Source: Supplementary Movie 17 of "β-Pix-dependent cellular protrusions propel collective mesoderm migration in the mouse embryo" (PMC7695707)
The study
The authors delete β-Pix (Arhgef7), an activator of the GTPases Rac1 and Cdc42, from the epiblast and its derivatives using Sox2-Cre (β-PixΔEpi). They image live embryos at about E7.5 and measure the shape, protrusions and movement of single mesoderm cells in 3D.

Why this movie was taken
It is the mutant half of a wild-type/mutant comparison of neighbouring cells in the mesodermal wings. The frames show computer reconstructions, not raw fluorescence: membrane-GFP outlines were drawn by hand on sagittal confocal sections and turned into 3D surfaces in Imaris. Each colour marks an individual cell and does not report a signal level; a sphere marks the cell's centroid and a line its longest axis. Black areas are not necessarily empty, since only outlined cells are drawn. The analysis used 5 min steps over about 1 h, but the timing of this file is not printed, and there is no scale bar or orientation label in the frames.

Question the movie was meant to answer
How are the longest axes of neighbouring mutant mesoderm cells oriented relative to one another, and how does this behave over time?

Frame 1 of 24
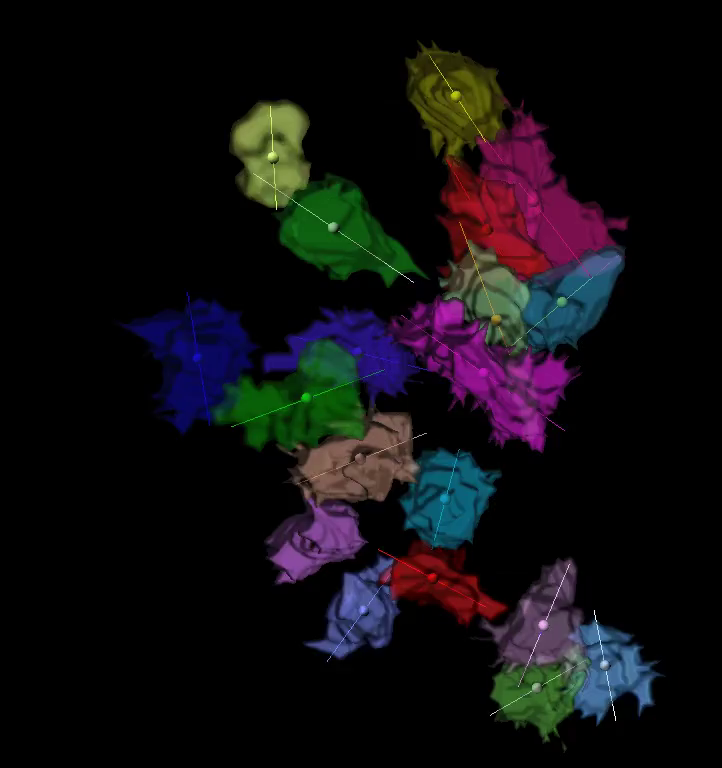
These are mesoderm cells in the wing of a gastrulating mouse embryo. Such cells normally leave the epiblast at the primitive streak by epithelial-to-mesenchymal transition, then migrate between epiblast and visceral endoderm, extending protrusions and touching their neighbours. In other migrating cells, Rac1 drives branched-actin protrusion, Cdc42 supports filopodia and polarity, and β-Pix helps activate both at adhesions. Here the epiblast lineage lacks β-Pix, so the movie probes whether neighbours can still share an elongation axis and hold it.

At the start, alignment is patchy. In the upper cluster several touching cells lean the same way, yet the cell at its outer edge lies nearly crosswise to them. In the middle, two cells that abut are almost exactly parallel, whereas the neighbour overlapping one of them is turned by about 35°, and the three packed at the far end point in different directions. Some cells are clearly elongated and one tapers into a single long process, but many are compact, with short spikes around most of their outline, which suggests no dominant leading edge. Hand tracing may exaggerate those spikes, and projection can shorten axes that tilt in depth. One smooth, two-lobed cell stands out; it may be rounding or dividing, but one frame cannot tell. Nor can it show whether these orientations persist, or how they differ from wild type.

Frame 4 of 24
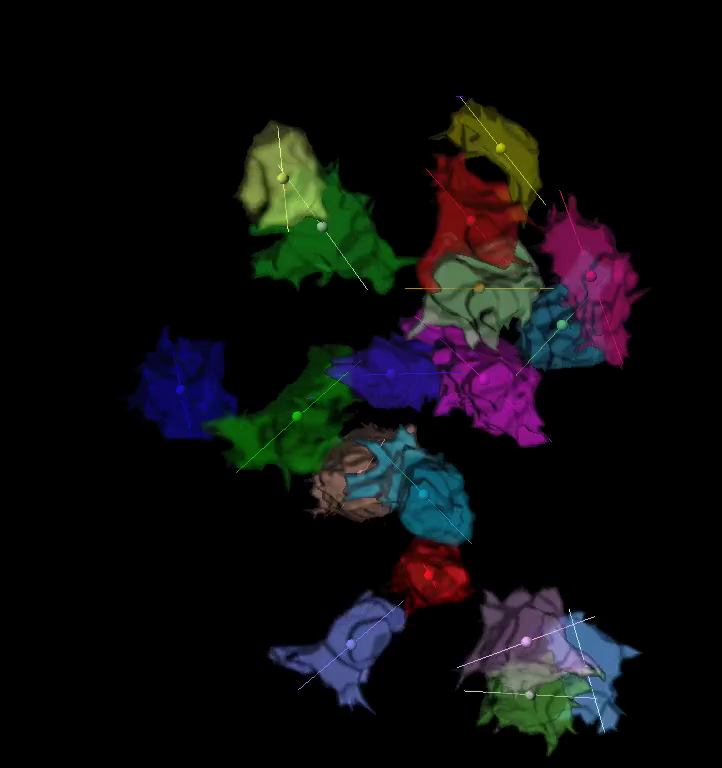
Neighbouring mutant cells keep changing shape, and alignment forms locally but neither lasts nor reaches the whole group. In the upper cluster, the central cell's long axis swings from steep to nearly crosswise, while the cell above it tips over and then returns. Others, including the outer crosswise cell, largely hold their axes. In the middle, one cell turns first and the neighbour it touches follows a frame later, so that with the compact cell beside them three cells briefly lie parallel at frame 3. This sequence could reflect coupling through contact, or shared guidance. The compact cell then pushes a broad, forked protrusion over its neighbour and its axis flips. β-Pix loss therefore does not abolish protrusion; other Rac1/Cdc42 activators probably compensate in part, though perhaps without stabilising one front. The cell below becomes compact with a very short projected axis, from rounding or tilting in depth.

At the top of the cluster, a compact cell becomes dumb-bell-shaped, then is replaced by a smaller one: probably division, with one daughter left untraced. The smooth two-lobed cell noted earlier instead loses its waist without splitting, arguing against division there.

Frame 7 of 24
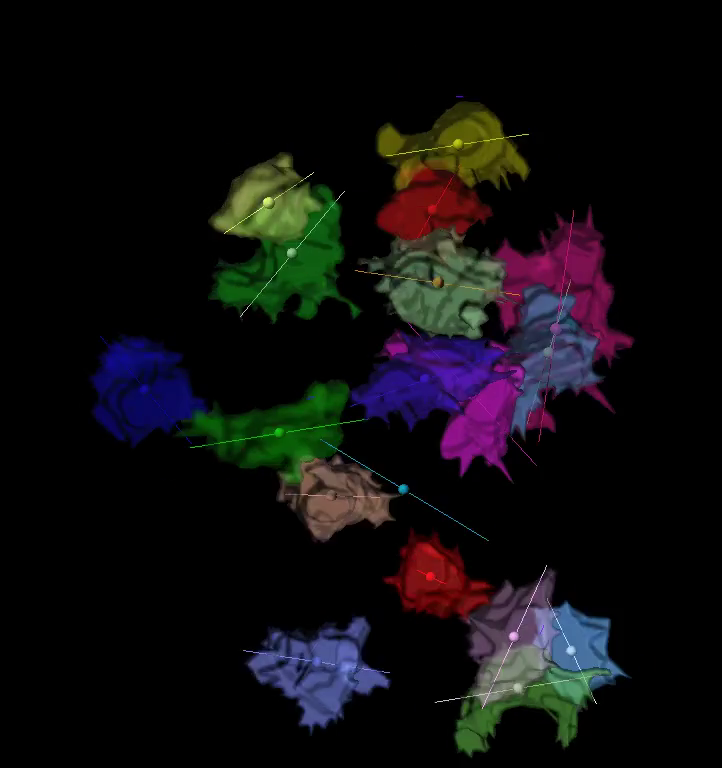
Neighbouring mutant cells can align, but the alignment stays local and can be lost within a few frames. The left-hand upper pair passes through a nearly crosswise arrangement, then becomes roughly parallel as both axes turn. At the outer edge of the main cluster, the cell that began crosswise turns steep until its axis matches the larger neighbour it overlaps, so a crossed contact can also become a parallel one. Meanwhile, two roughly parallel cells in the lowest trio diverge as one axis swings steeply, and the other cell becomes arched, with two broad extensions.

The middle cell's forked protrusion fills out into a broad sheet and the cell elongates, so it could still stabilise one extension for a while. Its surface is then missing, but its axis remains, indicating a rendering gap rather than cell loss. Above, the topmost cell, the probable daughter of the division, spreads from an arch and turns crosswise over a neighbour that shortens; respreading after division could explain this. Probably, without β-Pix, each cell redirects its protrusions without reliably passing a shared direction across contacts.

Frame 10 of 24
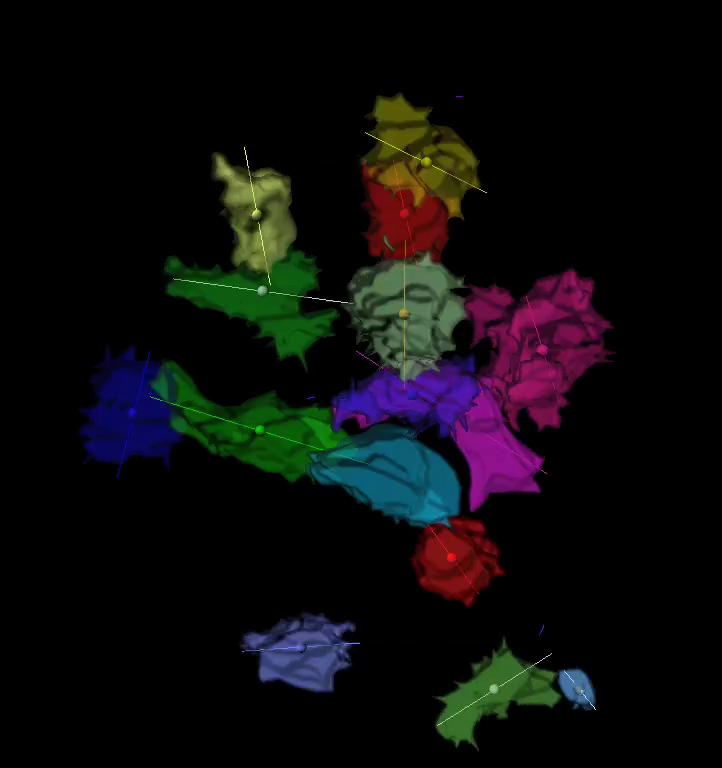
Neighbouring mutant cells gain and lose alignment at the same time in different places, so the defect looks more like a failure to hold or spread a shared axis than an inability to form one. The upper left pair, parallel before, comes apart in sequence: the outer cell turns first, then its partner swings the other way, leaving them nearly perpendicular although still in contact. In the column beside them, two touching cells become roughly parallel and steep, while the outermost one sends out a new protrusion and lies askew. The elongated middle cell stretches and tilts until it lines up end to end with the neighbour whose surface has reappeared, yet the cell at its other end lies crosswise.

Compact cells can swing their axes without much reshaping, because a nearly round body has a poorly defined long axis. Several cells disappear, including the outer-edge one that had just lined up with its neighbour, so that pair cannot be followed further. Two others shrink, one of them before vanishing, probably as they leave the traced volume; death cannot be excluded.

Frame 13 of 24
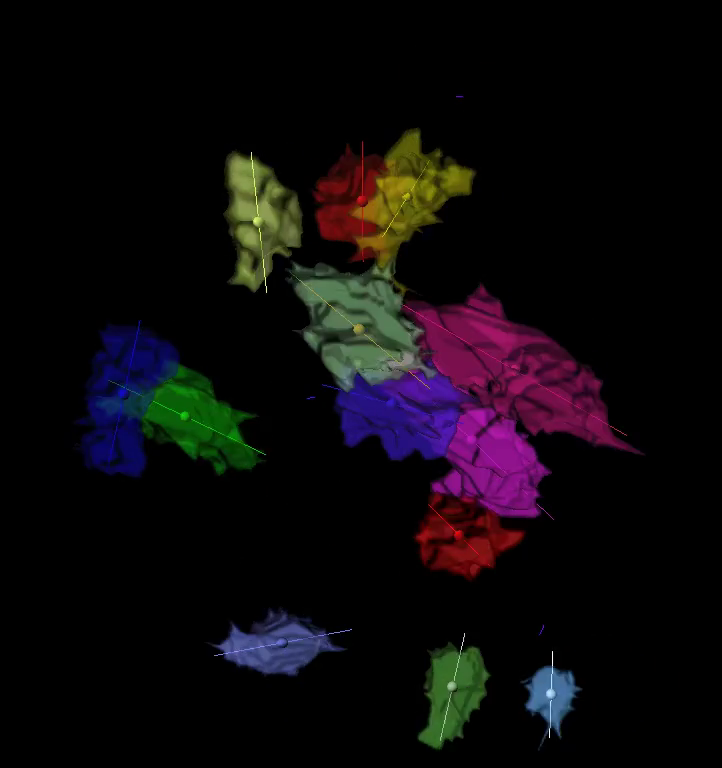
Alignment spreads in one place: four touching cells of the central cluster come to share one diagonal axis to within about 30°. The central cell and its outer neighbour turn first and nearly together, joining the already oblique cell below. The outer neighbour later stretches into a tapered shape, and the fourth cell tilts partway toward the others. Mechanical coupling or shared guidance could do this without β-Pix, though the movie cannot separate them.

Elsewhere, orientation remains unstable. The compact cell below this group swings away and back, the topmost cell turns through a wide angle, and the long middle cell shortens against a neighbour that stays crosswise. The central cell's long process appears just as the adjacent cell vanishes, then is gone; this may be brief protrusion into freed space, or membrane assigned to the wrong cell. In the lowest group, one cell spreads several processes over its small neighbour, then retracts and separates. Simple retraction is as likely as repulsion, because colliding wild-type mesoderm cells mostly stay attached and show no contact inhibition of locomotion (PMC6450669). The abrupt losses probably reflect tracing limits.

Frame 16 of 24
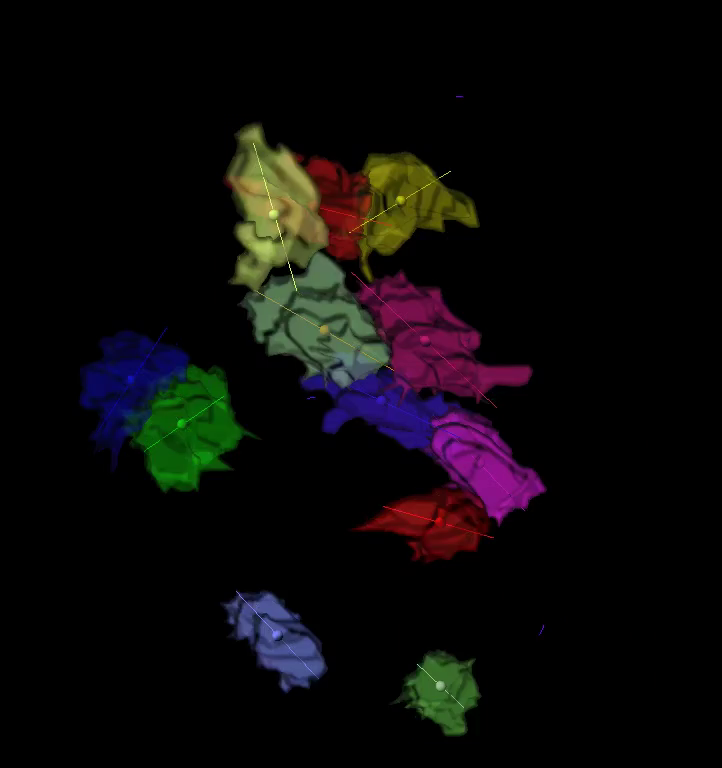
The central group holds its shared diagonal for the whole interval, which weakens my earlier idea that these mutant cells mainly fail to hold a common axis. All four cells keep reshaping: the outer one briefly pushes a narrow process between its neighbours, then shortens, leaving a thin extension at its far end, yet its axis stays close to theirs. Adhesion, crowding or shared guidance could maintain this without β-Pix.

Contact alone does not impose alignment. In the upper group, a cell swings abruptly from steep to crosswise as it spreads toward a neighbour across a gap; that neighbour extends a lobe to meet it, and they touch and overlap, but their axes remain strongly crossed. The left-hand pair, nearly perpendicular before, becomes roughly parallel, though one partner rounds up as it turns, making its axis less reliable.

Below the central group, the compact cell finally sends out one tapered protrusion and tilts away from the shared diagonal. The small lowest cell lengthens, then drops out, probably through a tracing limit.

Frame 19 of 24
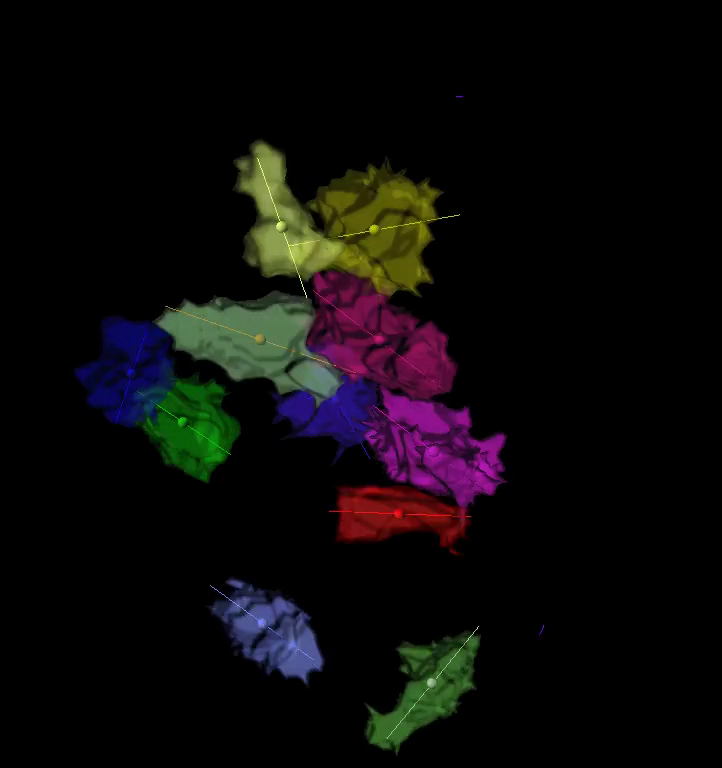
The central cluster advances together toward the left-hand pair, which stays nearly still, so without β-Pix these neighbours can still move collectively. They could be crawling, or being pulled or pushed along. The central cell goes furthest, stretching late into a long wedge that closes the gap to that pair; it may be protruding into open space. Their shared diagonal loosens: the outer cell and the one at the far end keep it, the central cell flattens, and the cell between them rounds up, then turns steeper. The compact cell below moves along too, but elongates nearly crosswise.

Elsewhere, alignment is brief or fails. The left-hand pair becomes nearly perpendicular again as its rounded partner swings. At the top, the strongly crossed touching pair turns almost parallel for a single frame before one of them drops out, probably untraced; its two neighbours then contact each other, one narrowing into a bent, two-armed shape, the other rounding after its axis swings steep and back. The lower compact cell extends at both ends and settles across its neighbour's axis, so good elongation does not guarantee alignment.

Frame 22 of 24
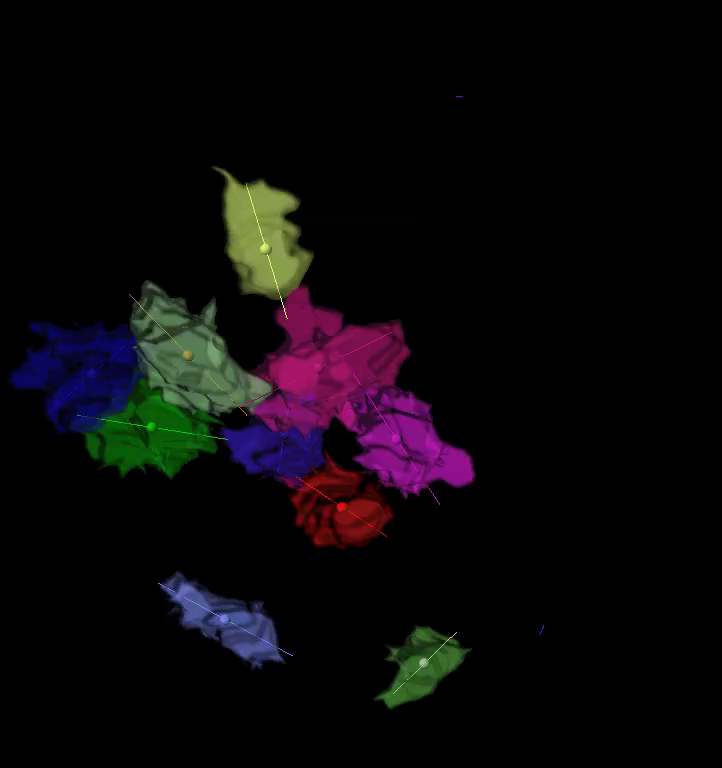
Without β-Pix, these neighbours keep shifting together while their axes drift apart, so sharing a displacement does not seem to require a shared elongation axis. The central cluster advances further, and the left-hand pair, nearly still before, now moves the same way. The inner of the two lowest cells, which touches no drawn neighbour, shifts about as far in the same direction, so tissue drift probably contributes, although the top cell and the outer lowest cell shift much less. One partner spreads ahead of the group; the other briefly stretches back toward the cluster, then shortens, and their axes stay crossed.

The old diagonal breaks as the central group's outer cell turns step by step until it lies across its former partners. It grows several lobes at once, one reaching the top cell, consistent with competing fronts and no single dominant one. The cell between swings repeatedly, while the central and far-end cells steepen but stay roughly parallel.

At the top, one cell vanishes, probably untraced, and its former neighbour remodels from two arms into a compact body with little axis change. The lowest two cells remain crosswise.

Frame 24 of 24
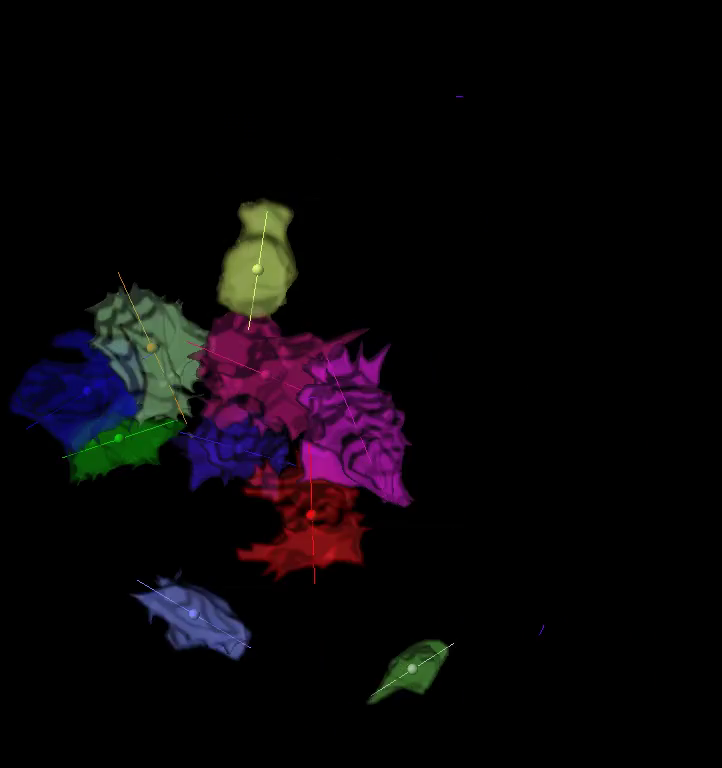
Without β-Pix, these neighbours end the movie still regrouping into small, changing sets of parallel cells rather than sharing one axis. The central group's outer cell retracts its lobe from the top cell and then touches it again. Its axis swings back past crosswise, so its break from the old diagonal was not final. It now roughly matches the cell between, which flattens, while the central and far-end cells remain parallel and steeper. The compact cell below turns upright as it reaches into the cluster, then spreads at both ends. The left-hand pair becomes roughly parallel again, whereas the lowest two stay crosswise.

Most of the cluster keeps advancing. The far-end cell stretches a long trailing process, then retracts it as its body moves up, consistent with crawling as well as passive drift. Protrusion, retraction and contact therefore persist; what probably suffers is stable shared polarity. Only the wild-type movie can show how much of this turnover is abnormal.

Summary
Mesoderm cells migrate individually while touching, so each cell's elongation axis can reflect its own protrusions, its neighbours' forces or shared guidance. The file prints no clock, so I time events by frame. In these β-Pix-deficient cells, alignment was patchy at frame 1. The topmost cell probably divided at frames 2 to 3, when three middle cells also lay parallel for a frame. By frame 7 the left-hand upper pair had become parallel, but it was nearly perpendicular by frame 10. Four touching cells came to share a diagonal to within about 30° by frame 13 and held it through frame 16. From frames 16 to 19 the diagonal loosened, and by frame 22 the outer cell had turned across its partners; smaller parallel sets re-formed by frame 24. Meanwhile the central cluster advanced and reached the left-hand pair by frame 19. Protrusion, retraction, elongation and contact continued throughout, so β-Pix is not essential for them here; other Rac1/Cdc42 activators probably compensate partly. Nineteen cells were drawn at the start and ten at the end, probably because cells left the traced volume.

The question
Neighbouring mutant cells had mixed orientations: some pairs were parallel, others crossed, and no common axis covered the group. Local alignment formed and dissolved repeatedly. Frame 1 shows the initial mixture, frames 7 to 10 a pair gaining and losing alignment, frames 13 to 16 the strongest shared diagonal, and frames 19 to 24 its loosening and regrouping. Contact alone did not ensure alignment. Across all drawn cells, the projected axes were never clearly more aligned than chance in nine sampled frames (order 0.1 to 0.4, where 1 is perfect alignment). The movie therefore answers the question partly. It describes the mutant behaviour, but not whether β-Pix loss causes it. In the wild-type companion movie, axes also look mixed in projection, with rough order 0.3 to 0.45 in four frames, while cells carry longer, thinner processes. The two ranges overlap, so these projected views alone do not show reduced alignment; 3D angles between neighbours from more cells would be needed. Poorly defined axes in compact cells add uncertainty.

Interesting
First, the central cell outran the left-hand pair and the gap between them closed (frames 13 to 19), while the outer cell gained new neighbours. The top cell hardly moved sideways, but at frames 19 to 22 an isolated lower cell shifted as far as the cluster. This could mean cell rearrangement on top of some tissue drift, so uniform drift alone is unlikely. I am fairly confident of the unequal movement, less so of active crawling. Tracking against the endoderm or extracellular matrix would separate crawling from tissue flow.

Second, in the lowest trio one cell dropped out by frame 9 and the other two lost contact by frame 13, while the central cluster stayed together. This could reflect weaker adhesion at some contacts; repulsion would be unexpected, because colliding wild-type mesoderm cells mostly stay attached (PMC6450669). My confidence is low, because untraced cells may lie between them. Imaging cadherin and active Rac1 at contacts, with all cells segmented, would test it.

Third, some axis reversals occurred in compact cells, whereas others accompanied new protrusions. Apparent polarity loss may therefore combine geometric ambiguity with real repolarisation. I am moderately sure. Weighting 3D axes by elongation and comparing them with protrusion direction and Golgi position would help.

